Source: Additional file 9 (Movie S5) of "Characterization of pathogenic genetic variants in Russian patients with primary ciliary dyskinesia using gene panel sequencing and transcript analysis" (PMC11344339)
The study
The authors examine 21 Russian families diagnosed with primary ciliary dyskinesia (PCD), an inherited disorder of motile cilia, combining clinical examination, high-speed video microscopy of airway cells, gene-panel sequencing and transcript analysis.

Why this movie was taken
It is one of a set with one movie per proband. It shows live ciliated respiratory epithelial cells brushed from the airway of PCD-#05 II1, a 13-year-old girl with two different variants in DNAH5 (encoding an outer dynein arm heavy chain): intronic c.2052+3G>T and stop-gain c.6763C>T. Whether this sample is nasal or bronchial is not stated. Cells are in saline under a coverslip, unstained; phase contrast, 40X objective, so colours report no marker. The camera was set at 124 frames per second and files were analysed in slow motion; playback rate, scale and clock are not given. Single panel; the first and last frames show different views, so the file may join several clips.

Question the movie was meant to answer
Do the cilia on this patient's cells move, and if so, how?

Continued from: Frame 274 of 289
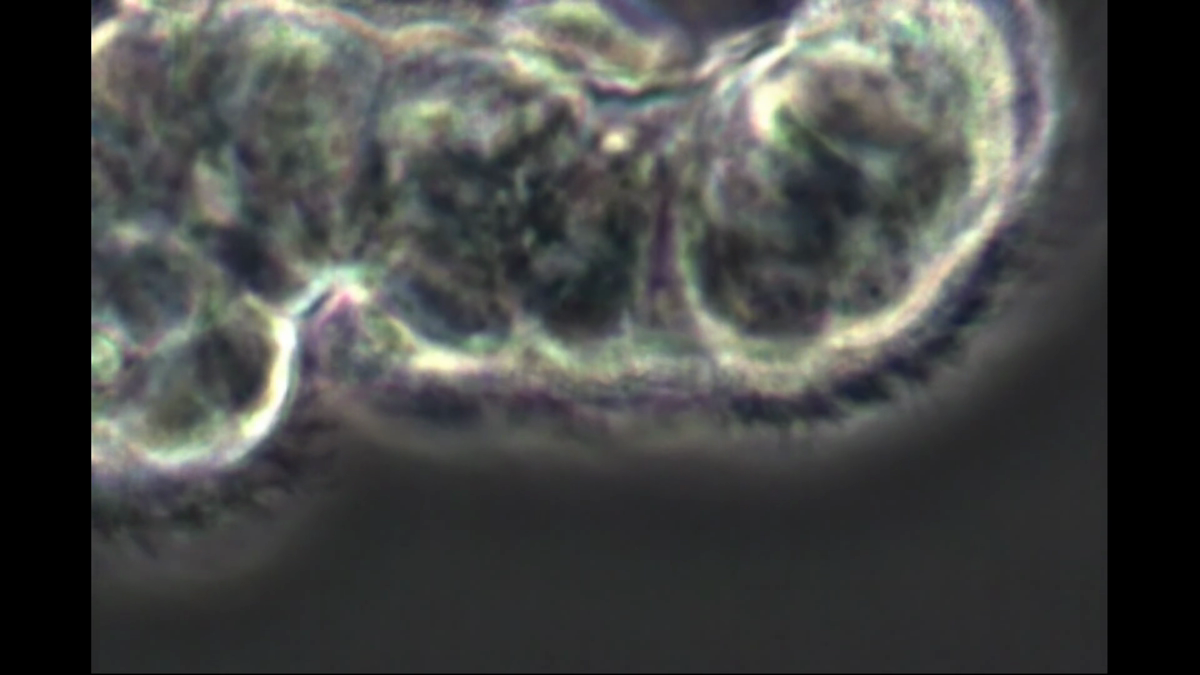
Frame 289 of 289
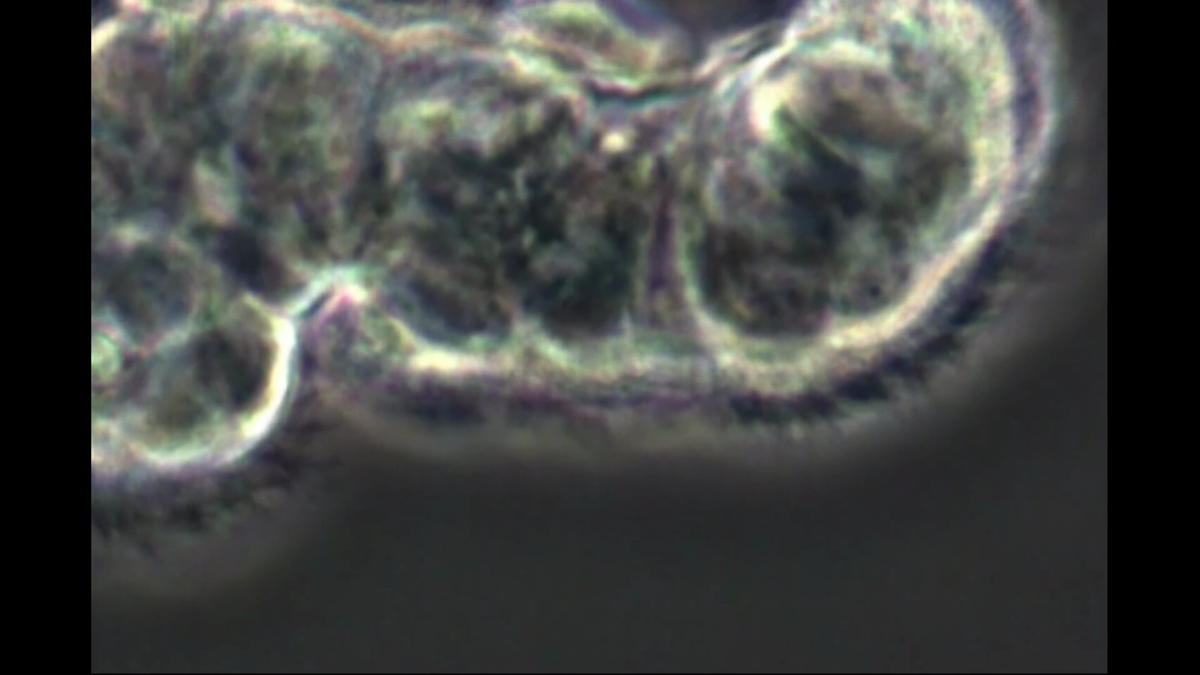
The rounded neighbour's cilia swing away from the cleft once more and hold there. Soft at frame 274, the fringe separates into two curved filaments by about 278, the lower one hooked and tilted away by nearly 30 degrees; it keeps that posture through 287, then fades at 288-289, probably as it starts to return or leaves the focal plane. The cell's apical border stays fixed, so the axonemes are bending.

If no camera frames were dropped, the tilted posture is held for about 80 ms, and its end comes roughly 0.2 s after the previous return near frame 260. The strokes therefore recur at irregular intervals and more slowly than a healthy airway beat. Successive strokes need not belong to the same cilium.

The tufts around the large rounded end keep their slant with only slight tip changes. The cilia of this patient therefore do move, but slowly, unevenly and without visible coordination. That fits weakened outer-arm drive, without revealing whether any DNAH5 protein remains or whether these cilia could clear mucus.

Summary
Airway cilia bend when dynein motors spend ATP to slide neighbouring microtubule doublets; outer arms normally supply most of the power and inner arms shape the bend. This girl's two DNAH5 variants should weaken or remove outer arms if they lie on opposite alleles, yet her cells carry dense cilia. If every camera frame was kept, the two clips last about 1.1 s and 1.0 s; in the first, every seventh picture or so is a repeat.

In the first clip (frames 1-165), cilia at the clump's tip bent, straightened and bundled around fixed bases, holding postures for about 0.1 s: they reached outward at 79-98, gathered at 133-139 and curled from about 155 to 165. The crowded lower margin also moved, less visibly.

After the cut at 166, cilia on a rounded neighbour repeated a slow stroke beside the cleft: tilting away over 174-196, returning by 207, tilting away again from 226, returning by about 262, and tilted away once more at 278-287. Tufts around the large rounded end kept one slant, with small tip changes and one fine cilium sweeping between them. No common wave appeared, and the cell bodies stayed almost still.

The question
The movie answers this largely. Yes, cilia move, while the apical borders stay fixed, but slowly and irregularly. Most of the motion lies below about 5 Hz and neither clip shows a regular beat, whereas cilia of some other patients in this set beat near 10 Hz by the same measure. The clearest repeated stroke, beside the cleft, recurs at about 2 Hz, against 7-19 Hz in healthy airway (PMC13598022). These rates assume 124 frames per second with none dropped.

Movement is uneven: wide at the first clump's tip and beside the cleft, slight in the tufts of the large end. Nearby cilia share little of their motion. Weak outer-arm drive fits the slow strokes and stiff regions, but motion cannot separate residual DNAH5 from inner arms alone, nor show whether mucus would clear.

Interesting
1. Neighbouring cells of one genotype move differently in the second clip. Splice leakage, ATP supply or brushing damage may vary between cells, though focus and viewing angle could contribute. The difference is moderately certain, its cause is not. Measure beating cell by cell, then stain the same cells for DNAH5.

2. Beside the cleft, cilia tilt away over about 0.13-0.16 s, return in about 0.05-0.07 s, and pause at either end. The asymmetry is clear; that it reflects delayed dynein switching is a guess. Faster, higher-magnification imaging of single cilia would test it.

3. The large end's tufts hold a shared slant from 166 to 289. They may be stiff axonemes resting in a common bend, possibly reflecting aligned basal bodies. I am fairly sure of the slant, unsure of its cause. Electron microscopy of basal feet, and ATP reactivation of permeabilised cells, would test this.

4. Cilia at the first clump's tip bundle briefly, around 133-139 and 162-165. Fluid coupling, contact or sticky residual mucus could join them, and overlap could imitate this; my confidence is low. Washing, and tracer beads to test flow, would help; the fixed speck beyond the tip is probably dirt in the optics and says nothing about flow.

